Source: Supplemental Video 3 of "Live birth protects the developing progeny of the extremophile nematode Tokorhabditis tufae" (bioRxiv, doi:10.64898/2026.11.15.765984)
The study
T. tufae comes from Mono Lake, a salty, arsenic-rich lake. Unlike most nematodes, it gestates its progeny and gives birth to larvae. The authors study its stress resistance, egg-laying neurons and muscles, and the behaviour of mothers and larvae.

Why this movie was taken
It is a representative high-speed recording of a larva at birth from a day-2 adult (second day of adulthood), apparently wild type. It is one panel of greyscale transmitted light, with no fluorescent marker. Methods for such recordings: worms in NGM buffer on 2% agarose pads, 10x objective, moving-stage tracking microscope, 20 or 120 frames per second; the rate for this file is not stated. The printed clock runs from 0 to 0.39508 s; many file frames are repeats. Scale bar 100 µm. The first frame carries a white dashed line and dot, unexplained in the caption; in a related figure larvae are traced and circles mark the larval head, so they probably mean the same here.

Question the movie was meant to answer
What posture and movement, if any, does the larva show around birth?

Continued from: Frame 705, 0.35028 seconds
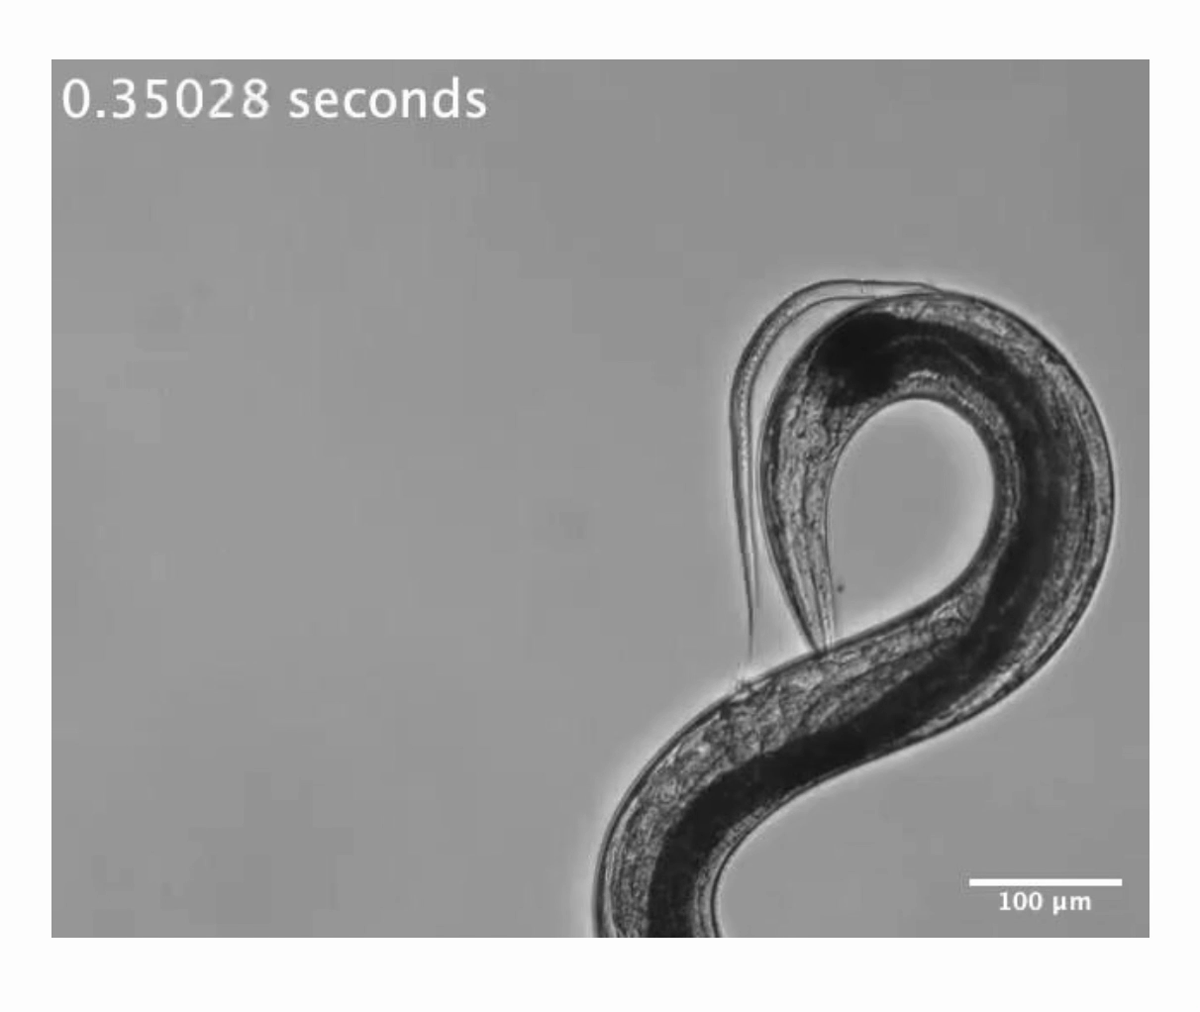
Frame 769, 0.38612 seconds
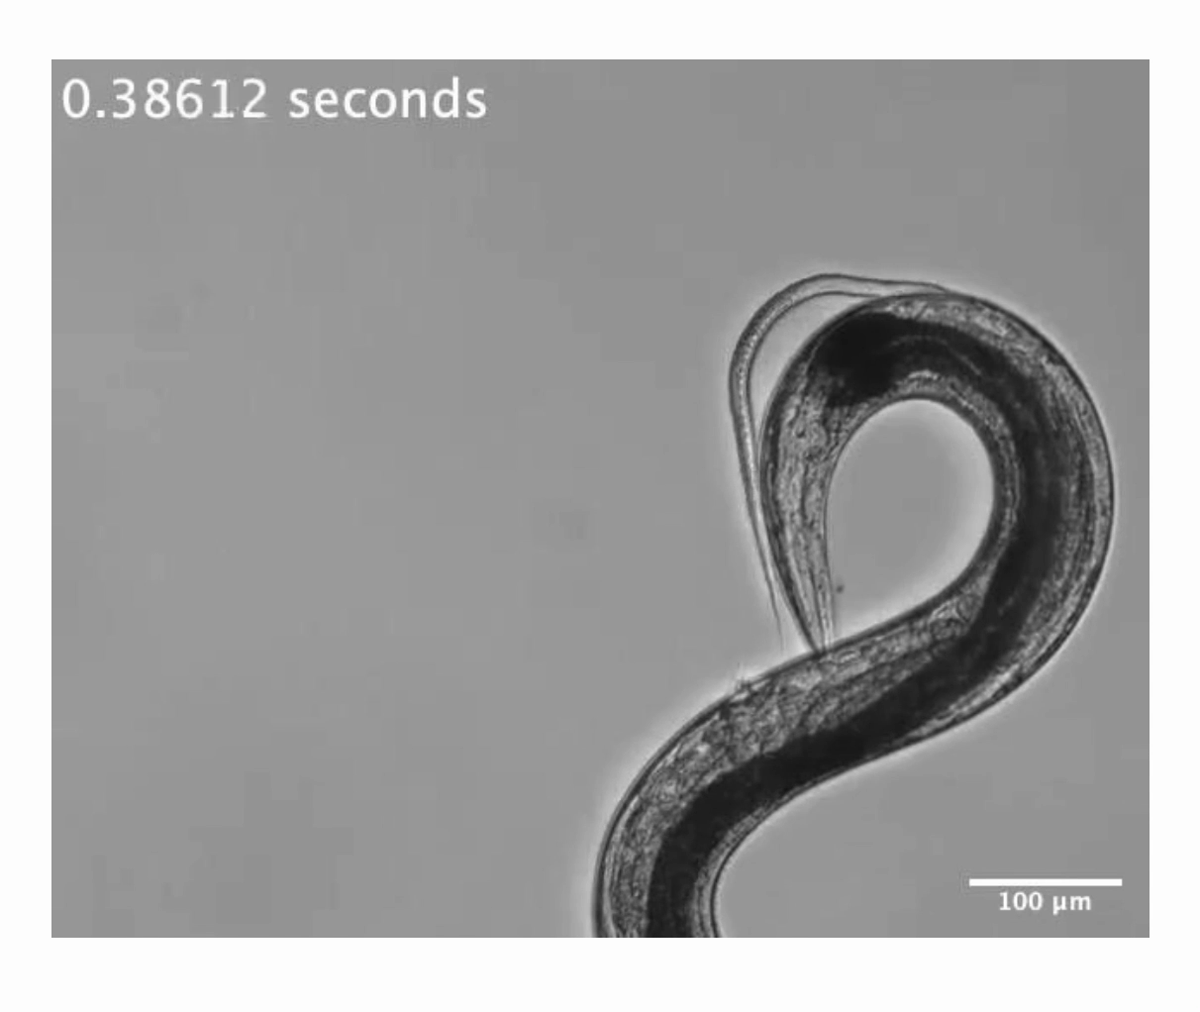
The newborn larva is now separate from her mother, and her bend deepens briefly before movement almost stops. Most of the change occurs between two exposures about 8 ms apart, just after 350 ms: the rear half swings toward the mother's tapered head end and the tail tip moves roughly 20 µm, about 2.5 mm/s. The tip now lies about 30 µm from the vulva, with no visible tether, so expulsion can no longer be driving the larva.

The swing tightens the overall curl in the same direction, as a bend spreading into the rear would. With her tail free, she can also pivot as a whole around the front lying against the mother; both probably contribute. The front flattens slightly where it meets the mother's edge, probably from contact, and is not a clear opposite stroke.

From about 368 ms the larva hardly changes. Her rear now touches or overlaps the mother's head end, which may have stopped it, or her muscles may be holding the curl. The mother remains still.

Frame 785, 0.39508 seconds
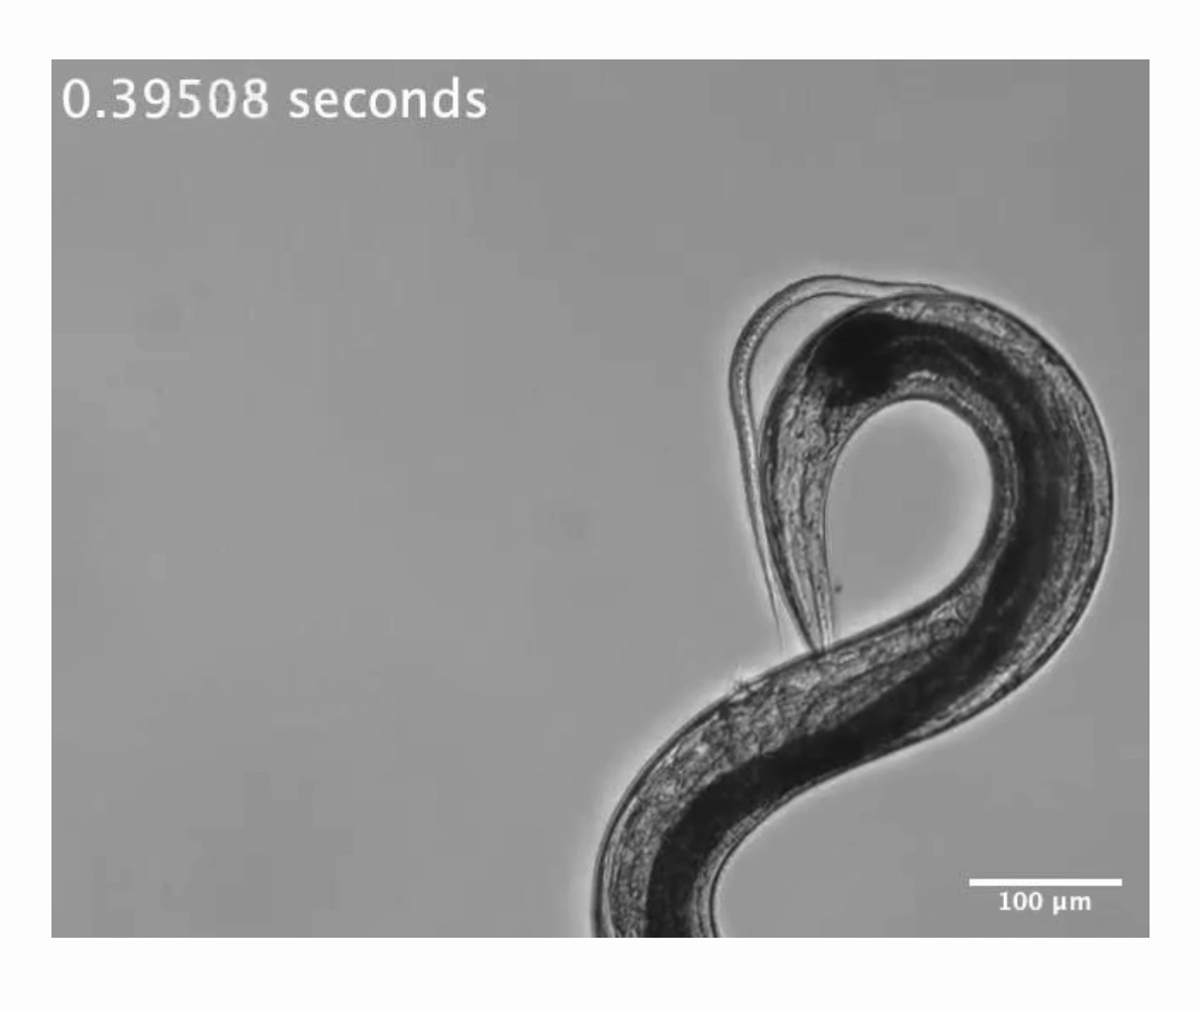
The larva has not visibly moved in these last 9 ms. It stays curled against its mother, head end over her loop, rear along her tapered head end, and the tail tip still about 30 µm from the vulva. The mother is also still, with curved outlines remaining in her uterus, so probably more young are to come.

The curl has now held for about 27 ms since 368 ms without springing back. *T. tufae* dauers lie straight or only weakly curved when heat-relaxed (PMC8363662), so if the larva is at that stage, contact, drag or sustained muscle tone must be holding this curl. A pause between strokes would look the same: *C. elegans* swims at roughly 2 strokes per second, so an opposite bend could easily fall after the recording ends.

The movie therefore shows fast head-first exit whose driving force it cannot identify, then a delayed larval bend that accompanies freeing of the tail and is probably muscular. Sustained swimming is not shown.

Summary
The mother gestates flexible larvae in her uterus, and one leaves head first through the vulva. From 0 to about 80 ms nothing visibly moves. The larva's tip appears at about 85 ms, with about 70 µm outside at 126 ms, 210 µm at 190 ms and 280 µm at 194 ms. Exit speeds up throughout, from about 1.5 to nearly 8 mm/s. Inside, a rounded profile at the far bend of the tracing collapses between about 110 and 155 ms, as a folded larva pulled straight would make it do. The mother's body wall and girth stay still.

The movie does not show what drives exit. Internal pressure released through an opened vulva and the larva's own straightening both fit. In the study's other recordings, vulval twitching does not precede birth, and a larva leaves a mother killed with SDS, bending visibly but taking more than twenty times as long as the birth shown beside it. Active maternal muscle is therefore not essential and larval movement can suffice, though a live mother may still contribute pressure or an easier opening.

From about 200 to 275 ms the larva unfolds and slows, its tail still at the vulva. From about 277 ms it bends around the mother's loop, fastest near 319 ms, and the bend shifts tailward. The tail comes free between about 335 and 345 ms. The larva curls further, then stays still from 368 to 395 ms.

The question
The movie answers this partly. Before birth the larva is probably folded into an S with its head at the vulva; this rests on the tracing, supported by the later collapse of the far profile. It shows no detectable movement then. It emerges head first and nearly straight or gently curved (126-190 ms), with no wave on the exposed part, so active and passive exit cannot be separated here. It then shows a tail hook (194-302 ms) and a renewed one-sided bend (277-350 ms) that probably reflects its own muscles, beginning before the tail is free. It ends curled and still. No opposite stroke appears, so the movie does not establish sustained swimming, and one birth cannot show what is typical.

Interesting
1. Exit speeds up as the tail approaches the vulva. The tapering tail may meet less resistance, or a body bent and held at the vulva may be released. The acceleration is clear, its cause is not. Muscle calcium reporters in larva and mother, or dead larvae in live mothers, could separate these.

2. The larva measures about 345 µm outside, matching published *T. tufae* dauers (336-361 µm; PMC8363662), but its tracing only about 230 µm. Hidden folds or depth probably explain the difference, not stretching. Three-dimensional imaging of labelled larvae in the uterus would test it.

3. The larva's renewed bend begins while its tail tip is still at the vulva and curves toward the mother. Release from confinement or touch might trigger movement, or stored elastic energy might contribute. I am moderately confident that muscle is involved, but unsure of the trigger. Larval muscle calcium imaging, paralysed larvae and touch-insensitive mutants could test this.

